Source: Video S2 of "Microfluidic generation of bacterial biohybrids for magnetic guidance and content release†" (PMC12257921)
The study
The authors use droplet microfluidics to make alginate hydrogel beads ("biohybrids") holding nickel-based magnetic microparticles and E. coli that carry a lac operon-based GFP circuit inducible by IPTG. They test the bacteria's gene expression, magnetic steering of the beads, and chemical breakdown of the gel.

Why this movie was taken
It is part of the test of the encapsulated bacteria's response to the inducer. Intact biohybrids were exposed to 1 mM IPTG and imaged by fluorescence microscopy. Green is GFP, a cytoplasmic protein in the bacteria; the gel and the magnetic particles are not described as labelled. Single panel, many beads per field. The caption states a period of 240 min; there are 24 frames, so about 10 min apart if evenly spaced (interval not stated, no clock printed). The caption gives the scale bar as 100 µm, but this is uncertain: the paper reports a mean bead diameter of 128 µm, which does not fit that bar.

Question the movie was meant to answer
Does GFP fluorescence in the encapsulated bacteria change over time after IPTG is added, and if so where and when?

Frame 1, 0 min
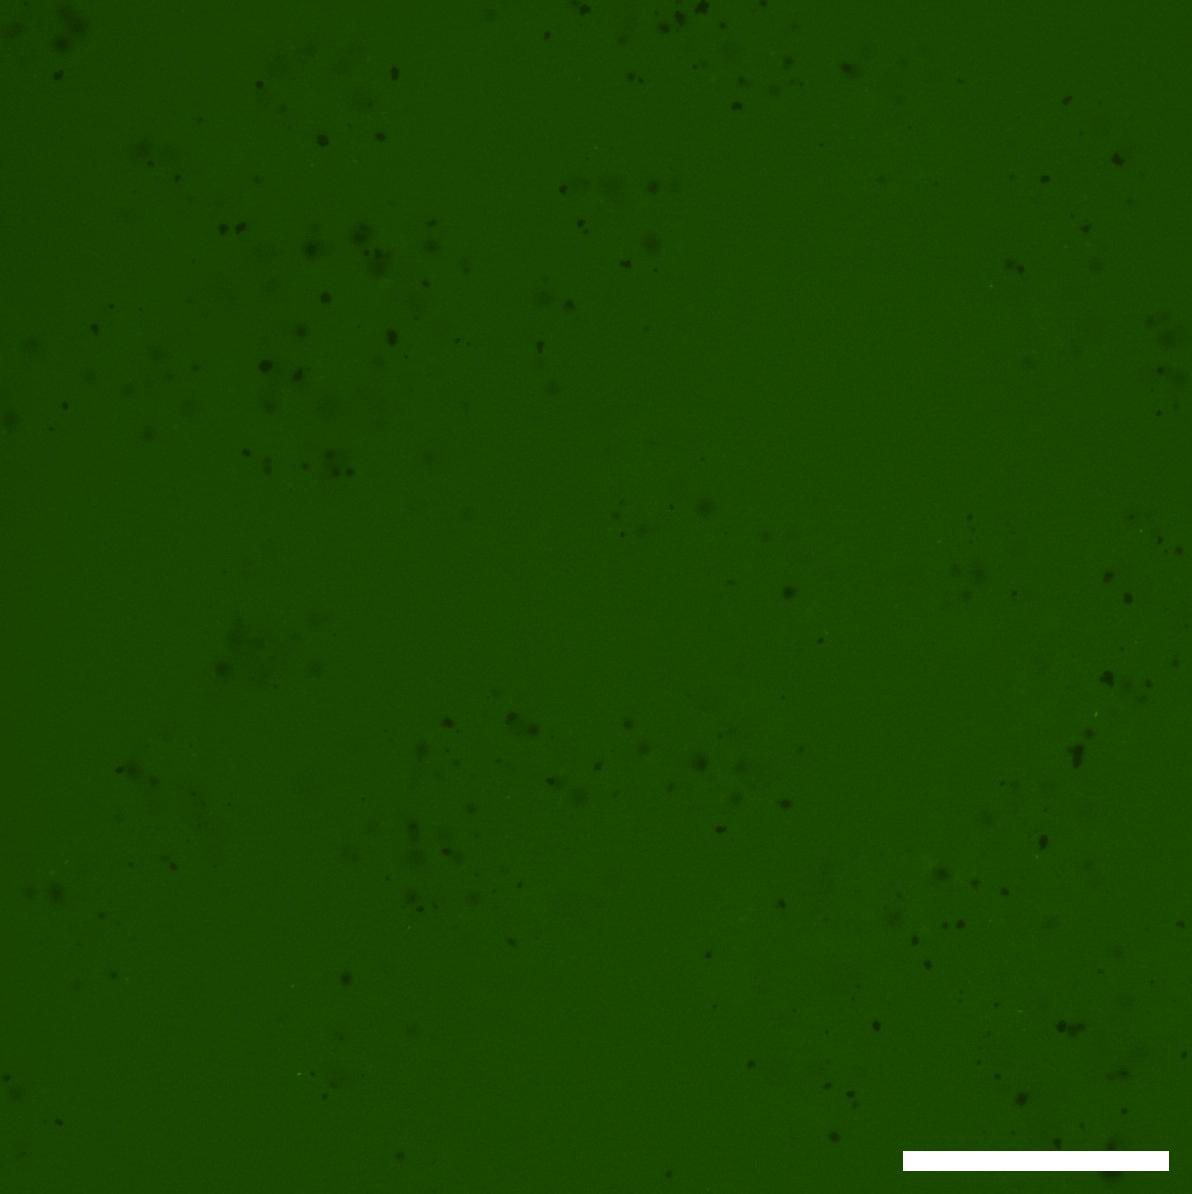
The system is a population of *E. coli* held in alginate hydrogel beads alongside nickel-based microparticles that let a magnet steer each bead. The bacteria carry a lac-based switch: without inducer, LacI repressor sits on the operator and keeps *gfp* transcription low. IPTG binds LacI and loosens its grip on the DNA, so the cells can transcribe and translate GFP, whose chromophore then needs oxygen to mature. Alginate is open to small molecules, and by a rough estimate IPTG should cross a bead of the reported size in seconds to a minute. Any longer lag would therefore more likely reflect entry into the cells, which one model puts at seconds with lactose permease but about 10–60 min by simple diffusion (PMC10639102), or protein synthesis, maturation and growth. The experiment tests whether trapped cells stay alive and responsive enough to make GFP.

At the start the circuit looks essentially off. No bead stands out from the even background glow, which probably comes from the medium or the camera rather than from cells. A few dozen tiny faint bright specks lie among the particles and almost none in open medium, so some could be encapsulated cells with leaky expression. The dark spots are most likely the magnetic particles blocking that glow; their loose clusters, some sharp and some blurred, suggest particles at different depths within beads whose edges cannot be made out. Unlit bacteria are invisible here, so their number and arrangement remain unknown.

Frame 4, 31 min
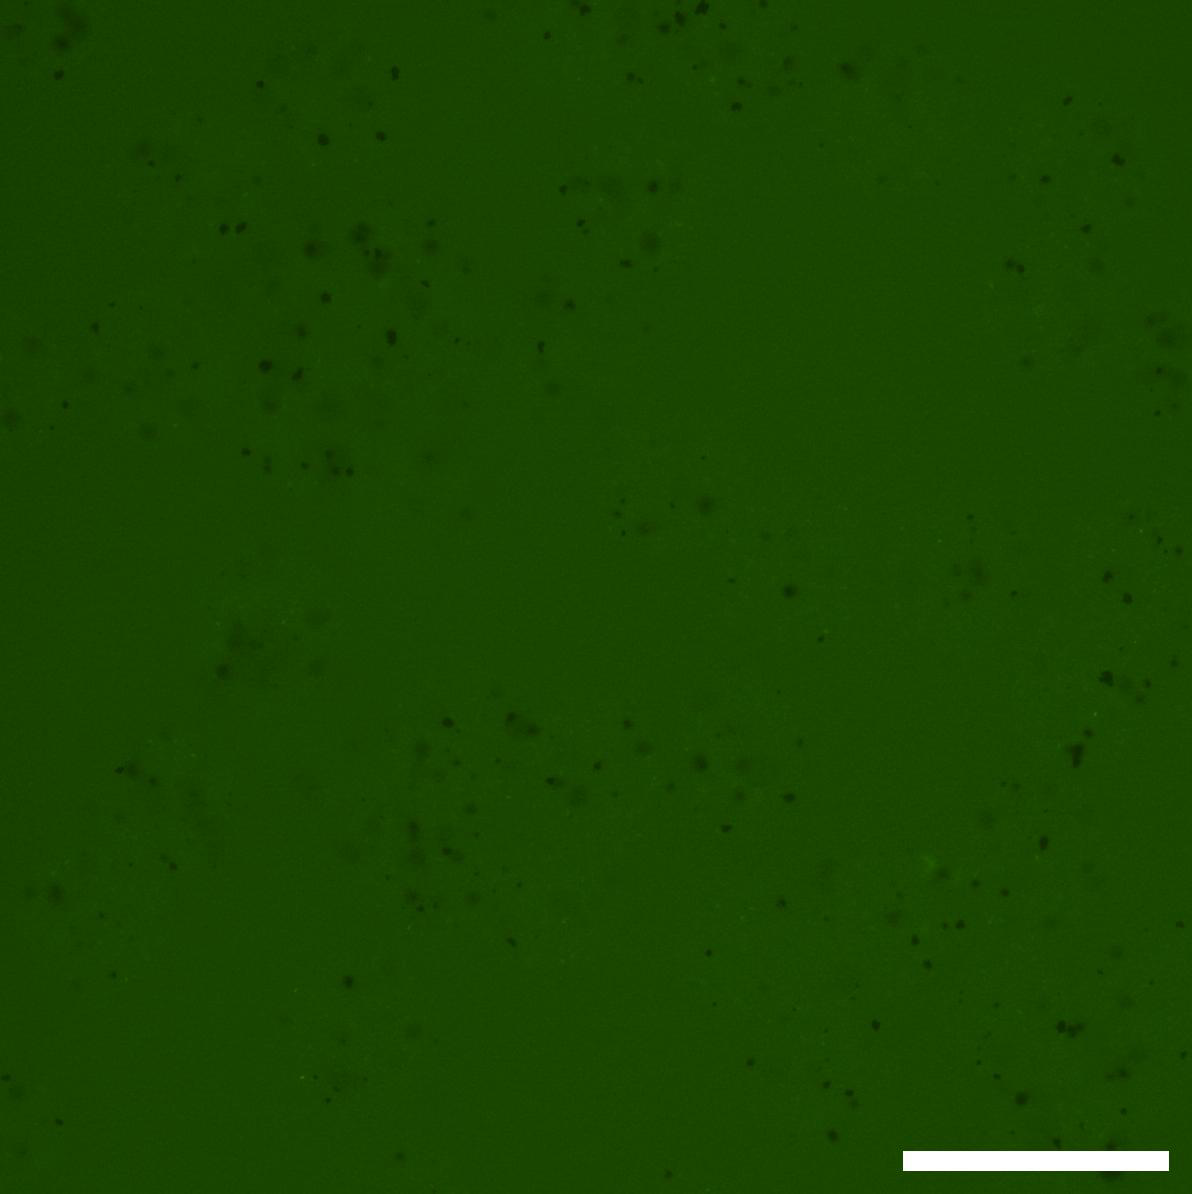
The first bacteria are probably now accumulating enough mature GFP to be seen, although the response is still barely above background. From about 21 min, very faint new pinpoints join the few specks present at the start among several of the particle clusters, and a small hazy glow beside one cluster becomes slightly clearer by 31 min. The pinpoints fit single cells or tiny groups, while the haze could be a group of cells lying out of focus. The particles keep nearly the same sharpness, so refocusing is an unlikely cause.

A lag of this length fits cells that must take up IPTG, transcribe and translate *gfp*, and then wait for the chromophore to mature, though the exact moment of IPTG addition is unknown. Because the new signals lie near particles, which mark bead interiors, the responders are probably encapsulated cells. Most of the field stays unlit, so other cells may be slower, sparse or still below detection. Growth of leaky cells could also contribute, since this movie has no uninduced control.

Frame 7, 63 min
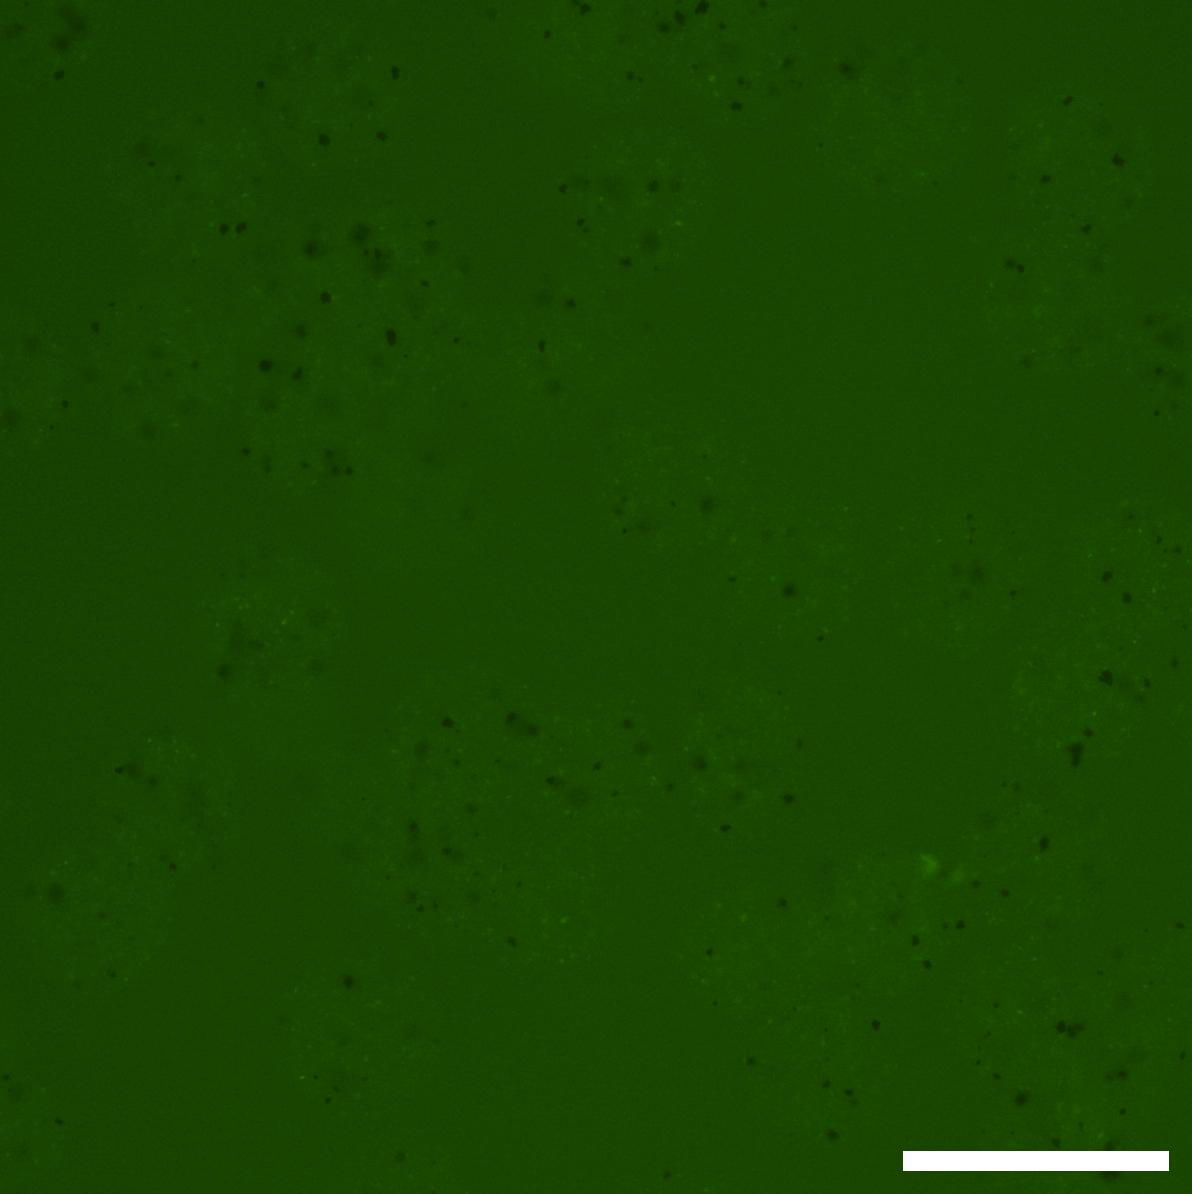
The encapsulated bacteria are now switching on GFP across the population, in nearly every bead that can be made out. Sparse pinpoints at 42 min become more numerous by 52 min, and by 63 min they fill rounded patches that outline individual beads. One patch holds hardly any particles, so the responding cells, not the nickel, now best mark the gel.

Cells light up throughout each patch with no clear rim-first sequence, and most beads become detectable within about two frames of each other. That fits IPTG reaching the whole gel quickly, leaving entry into the cells, GFP synthesis and maturation to set the pace. The gaps between beads stay at background, so the responders are mostly trapped cells that keep their GFP inside.

Brightness varies between cells, probably from differences in circuit copy number, metabolic state and depth of focus. The hazy source has brightened and a smaller one now shows beside it, possibly dense cell clumps. Induction and growth cannot yet be separated.

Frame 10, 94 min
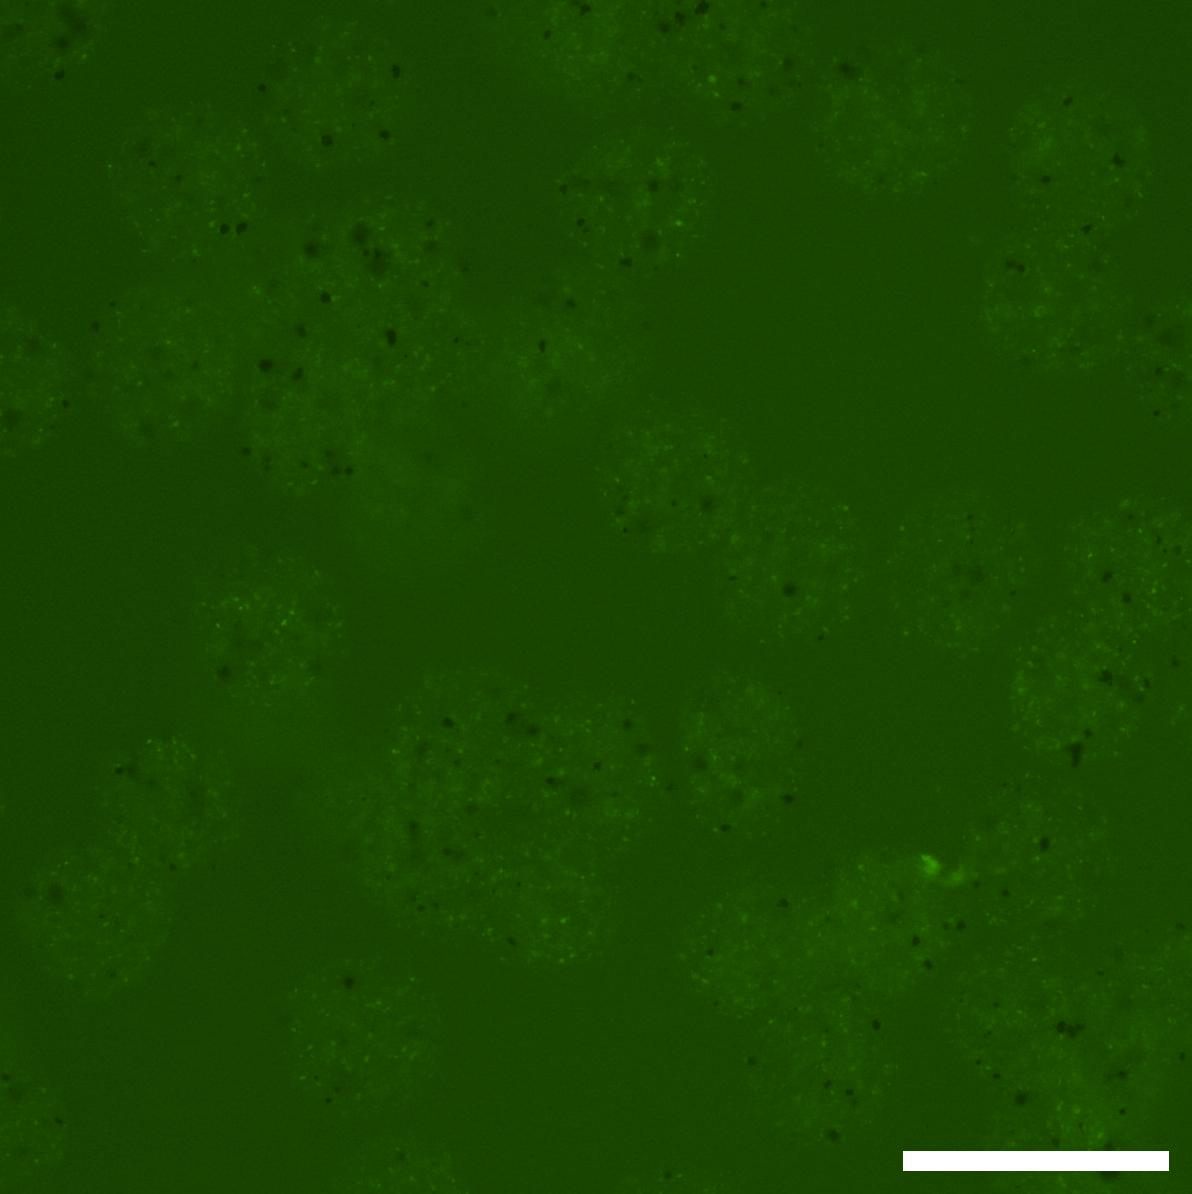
The trapped bacteria keep accumulating GFP, and the response now defines almost every bead as a disc of lit cells. The rise steepens from 63 to 94 min: beads more than double their signal above the gaps, and each step adds more than the one before. That fits LacI staying inactivated while a probably stable GFP is made faster, whether by each cell, by more cells, or both.

Bright points present at 63 min gain signal in place, and those that can be followed roughly double in brightness without becoming measurably wider. GFP per point is therefore rising and the alginate is holding the cells still. A first division inside such a blurred point could go unseen, so the points do not tell us whether growth contributes. More points also appear, either slower or dimmer cells crossing detection, or new daughters.

Diffuse glow between points probably comes from out-of-focus cells. No bead shows a consistent dark core, which argues against severe oxygen or inducer shortage inside, although overlapping depths could hide a mild one. The paired hazy source remains brightest and stays compact, consistent with dense clumps.

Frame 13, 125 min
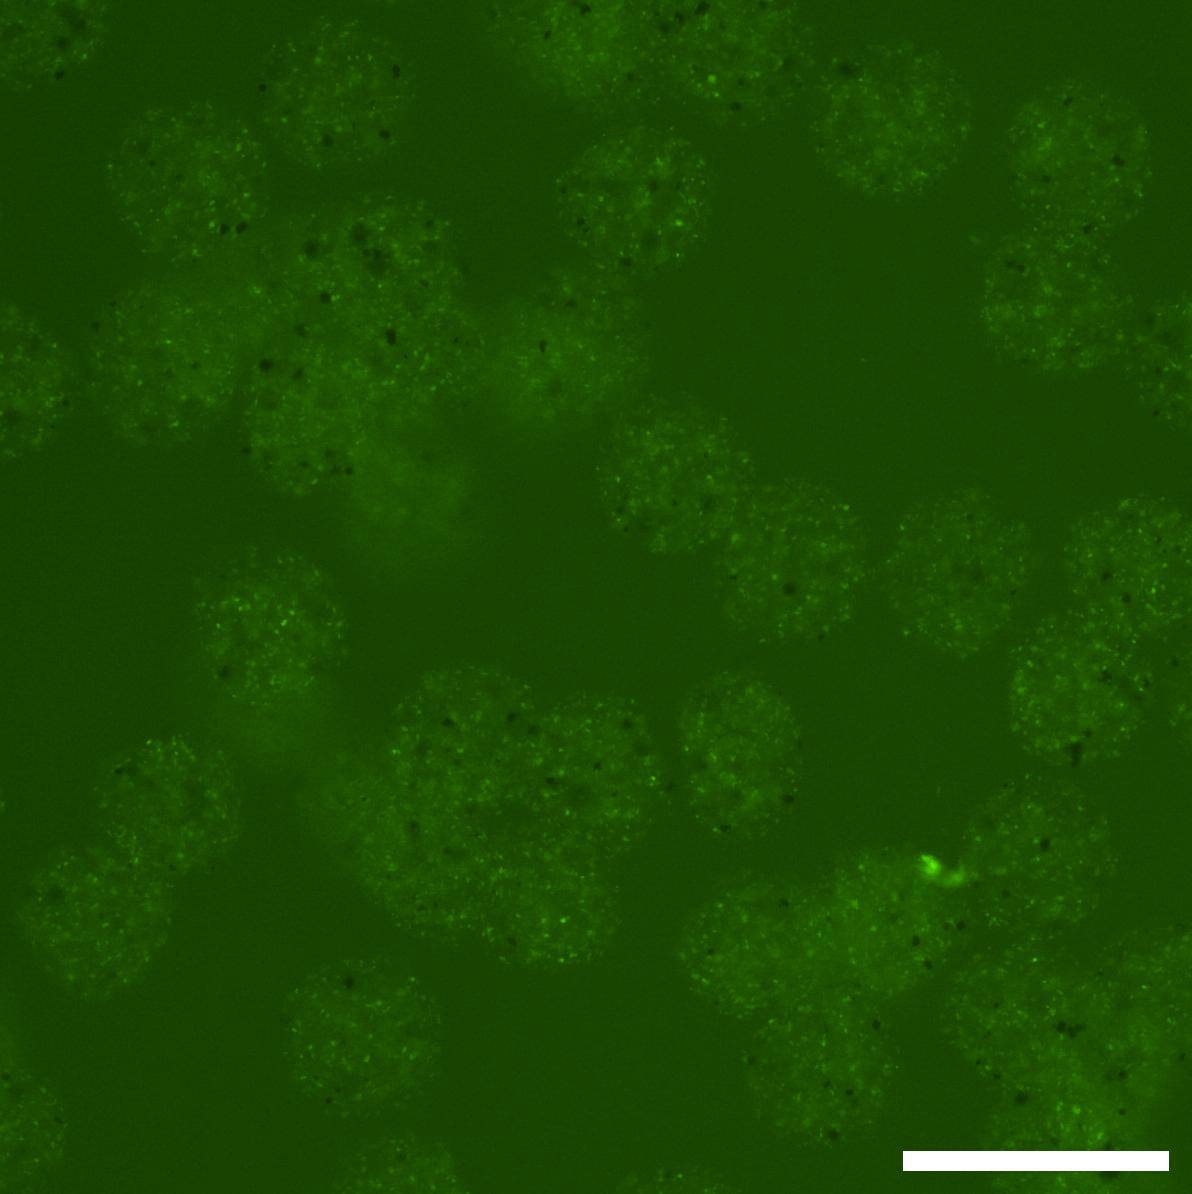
The bacteria are making GFP at a still increasing rate. Bead signal about doubles from 94 to 125 min with no plateau, and beads brighten together. Nearly all visible points take part, so this looks like a graded rise in many cells rather than a few cells switching fully on while others stay off, although unlit cells would not be seen. One millimolar IPTG is a high dose, but whether it enters these cells through lactose permease or by slower diffusion is not known; published modelling favours the permease (PMC10639102).

Beads in other focal planes are responding too: blurred discs beside and beneath sharper beads, barely visible at 94 min, are now plain, so induction is not confined to one layer. Many bright points hold their positions and intensify. Some look slightly larger, perhaps from early division in place, though brightness alone could do this.

Gaps between beads remain near background, so little GFP or few cells are escaping. The paired hazy source now looks like one curved strand between beads; it also about doubles in step with the beads, which favours a bacterial aggregate over constant autofluorescent debris.

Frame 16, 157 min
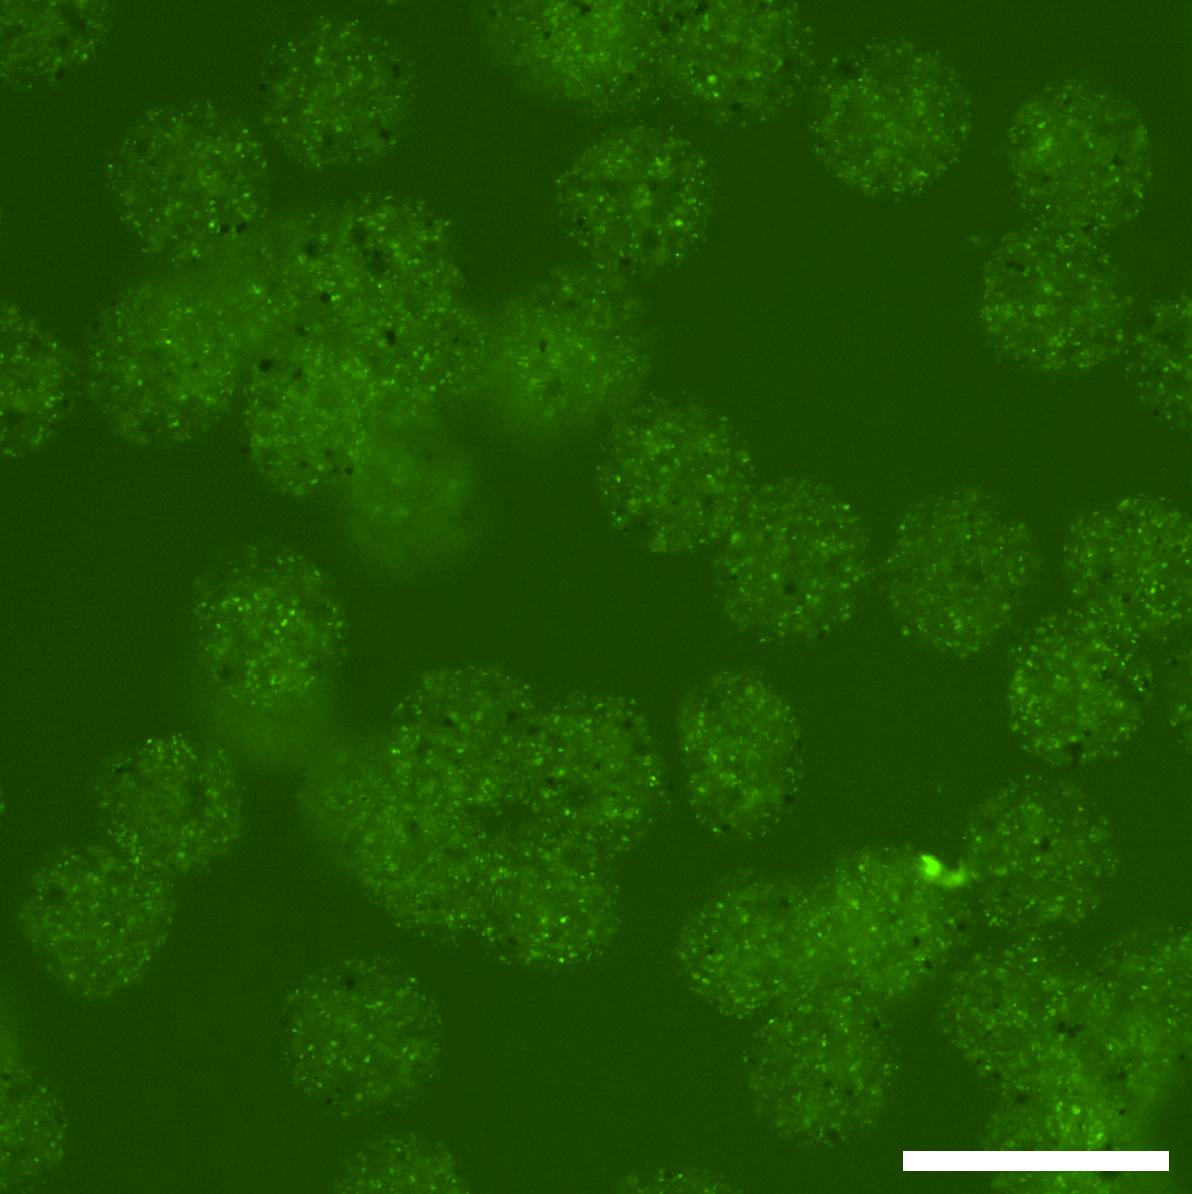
The trapped bacteria are still net producers of GFP more than two hours into the recording. Each step from 125 to 157 min brightens both the points and the haze of deeper cells, and each adds more than the last, while the space between beads barely changes, which argues against lamp or camera drift. Such accelerating accumulation implies that cells inside the gel still have energy, amino acids and enough oxygen to mature the chromophore. Supply is therefore not yet visibly limiting, even in crowded, overlapping beads.

Bead outlines and most bright points stay in place, so the alginate remains intact and keeps holding the cells. The points followed through this interval gain more than half again in brightness but hardly widen, so their larger look is mostly brightness. At the reported bead size a point is about 4 µm across with blur, enough to hide two or more packed cells, so division in place is neither shown nor excluded. The curved strand also brightens, still consistent with a bacterial aggregate, although its thick end now reaches the display ceiling.

